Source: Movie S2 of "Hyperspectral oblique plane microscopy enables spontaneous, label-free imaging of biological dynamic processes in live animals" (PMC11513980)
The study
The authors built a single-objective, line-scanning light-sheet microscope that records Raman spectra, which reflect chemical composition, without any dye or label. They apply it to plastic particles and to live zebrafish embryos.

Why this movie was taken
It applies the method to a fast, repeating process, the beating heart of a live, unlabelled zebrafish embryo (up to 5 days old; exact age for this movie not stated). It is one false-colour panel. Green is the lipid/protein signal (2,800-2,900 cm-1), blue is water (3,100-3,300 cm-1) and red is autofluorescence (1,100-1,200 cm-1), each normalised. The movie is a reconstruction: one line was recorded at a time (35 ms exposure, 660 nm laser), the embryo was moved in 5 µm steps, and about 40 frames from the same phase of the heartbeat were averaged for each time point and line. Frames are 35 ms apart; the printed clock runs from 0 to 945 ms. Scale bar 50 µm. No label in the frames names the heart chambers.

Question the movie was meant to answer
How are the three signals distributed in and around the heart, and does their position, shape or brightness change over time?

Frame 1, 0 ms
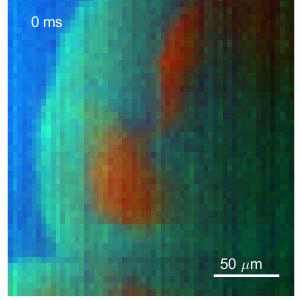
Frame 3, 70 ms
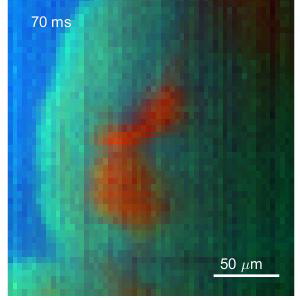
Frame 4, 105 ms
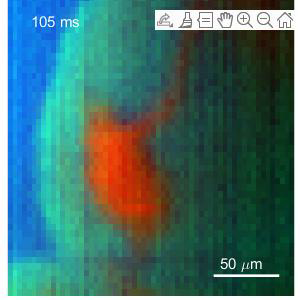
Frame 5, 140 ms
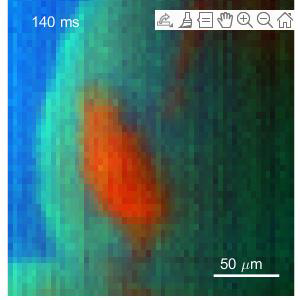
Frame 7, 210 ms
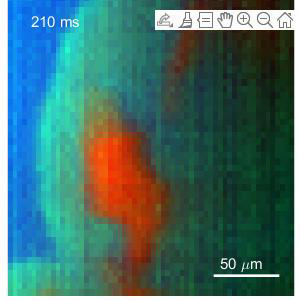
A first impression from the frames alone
Water signal falls more than lipid/protein signal as blood fills the ventricle. Seen in frames: as autofluorescence rises during filling, the displayed water and lipid/protein signals fall, by about half and a quarter in the earlier reading, and recover by the next rest. Established knowledge: blood is itself mostly water, so a large water loss is not expected from blood arriving. A loss of light common to all bands, or rescaling each pixel by its total, should reduce both signals by a similar fraction. Inference: the unequal fall could mean that hydrated material (pericardial fluid or cardiac jelly) is displaced by protein-rich blood, that blood removes the longer-wavelength water light more strongly, or that fluorescence leaks into the lipid/protein band and hides its fall. The first would be a beat-by-beat chemical contrast without dye; the last would be an artefact that limits how the channels can be read.

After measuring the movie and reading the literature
Water signal dims where heart blood glows
In one label-free movie of one beating zebrafish heart, the displayed water signal drops more than the lipid/protein signal wherever glowing blood arrives; this may well be a side effect of subtracting the glow and scaling the colours, but the spectra needed to prove that were not available.

The test that would settle the cause, unsubtracted blood spectra above 2,760 cm-1, could not be run. What follows separates what is seen from what is inferred, for one heart.

Seen: as blood enters the ventricle its autofluorescence brightens and both Raman channels dim, water more than lipid/protein. At the inlet, frame 2 to 5, water falls from 119 to 41 and lipid/protein from 157 to 101. Across the heart, water falls by the larger fraction in 584 of 589 sampled points, and in 394 of 399 away from the display floor. It is not an inlet event: the same trade-off appears in five of five heart regions, with the atrium in opposite phase. Static regions are steady. The second beat shares source frames with the first, so it is no replicate, and the other movie shows only microplastics.

Inferred: the size of the fall cannot be read as a loss of water. Blood is mostly water (established knowledge), and protein-rich blood should raise the lipid/protein band. Tissue apparently behind the ventricle shows no shading beyond a time-shift null, -3.1% against up to 3.8%, and a proportional loss fits water poorly, so absorption or scattering along the beam is a weak explanation.

The supplement points to the fluorescence subtraction. The authors state that it overestimated the background near 3,000 cm-1 and reduced the heart's water peak, and that they then held the estimate flat from 2,760 cm-1. With constant Raman content, simulated fluorescence that declines beyond that point gives the observed pattern in 43 of 48 settings. With a flat or rising background it does so in 0 of 48, and the one published heart spectrum is nearly flat just below that point. That counts against this account. The display adds distortion: water is near its floor in 44% of bright-blood samples, and Fig. 4 shows the same frames with different scaling.

Other points against it: exchange of blood for tissue would track the glow as well, lipid/protein fits no simple model well, and at the inlet it dips one frame before the glow arrives, possibly wall movement.

I therefore put a processing and display effect at about 50%, real exchange with some light loss at 25%, and attenuation at 15%. The source paper shows the maps and names the baseline problem but, in its heart Results and the Discussion read, neither plots nor discusses the water fall. This is a caution about reading channel colours as composition, not a finding about heart chemistry.

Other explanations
1. Real exchange: blood replaces more watery fluid, or protein-rich red cells dilute water, with some common loss of light (about 25%). For: an exchange also gives changes proportional to red, so the additive blue fit (R2 0.78, unclipped points) does not exclude it. Against: a 60-80% fall is too large for composition alone as blood is mostly water (established), and lipid/protein should rise but falls. Only 1.7% of red-static points show a blue swing, so displaced water is not seen collecting elsewhere. Raw spectra needed.

2. Loss of light in blood, common or stronger at water wavelengths (about 15%). For: both bands fall; scatter or out-of-plane loss inside blood is not tested. Against: a purely proportional loss fits blue poorly (R2 -0.18). Shadow test: tissue to the right of the ventricle changes -3.1% blue and -2.2% green when the ventricle is full, within the time-shift null (up to 3.8% and 3.2%), against -61.5% and -23.1% within the ventricle as positive case. Caveats: the light direction in this panel is inferred from the brightness fall, and the ventricle's own values do not exceed every shifted null for blue (70.6%), because the signal is periodic and a half-cycle shift reverses it. Haemoglobin absorption near 810-840 nm over about 50 µm should be very small (established knowledge, estimate).

3. Fluorescence leaking into the lipid/protein band hides its fall (about 8%): not excluded, no direct test.

4. Noise, drift, video fault or per-pixel rescaling (<2%): static controls are steady and channel sums differ about threefold across the field.

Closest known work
Nearest: PMC11513980 (source, opened): same data; it states that baseline estimation lowers the heart water peak. What is left is only the measured link, within one heart, between blood glow and the displayed water fall.
PMC7710741 (opened by keyword passages): confocal Raman of zebrafish embryos with background subtraction against autofluorescence and a water component; in those passages no Raman imaging through the heartbeat.
PMC5579526 (opened by keyword passages): background-correction methods; residues and distortion are possible, with difficulty in the high-wavenumber region for some normalisations, though EMSC can avoid distortion. Not heart, blood or this algorithm.
Seen in search only: PMC11591673 (zebrafish baseline spectra), PMC10457228 (Raman water and CH analysis in laryngeal tissue).

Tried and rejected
Rejected: noise, drift, repeated frames; per-pixel rescaling; the second beat as replication.
Inconclusive: additive against proportional fits (blue R2 0.78 against 0.47 and -0.18) weigh against attenuation but cannot separate over-subtraction from exchange; for green no model fits well (R2 0.31, 0.21, 0.11).
Simulation: works only if the background declines (43 of 48), never if flat or rising (0 of 48), so it shows possibility, not cause.
Shadow test: no shading beyond the null behind the ventricle.
Counter to a simple red-driven effect: green leads red by one frame at the inlet (residual about -16 at frames 3 and 17).
Not run: raw spectra, linearity of the display, spectra of blood or pericardial fluid. Searches found no cycle-resolved heart water Raman beyond the source.

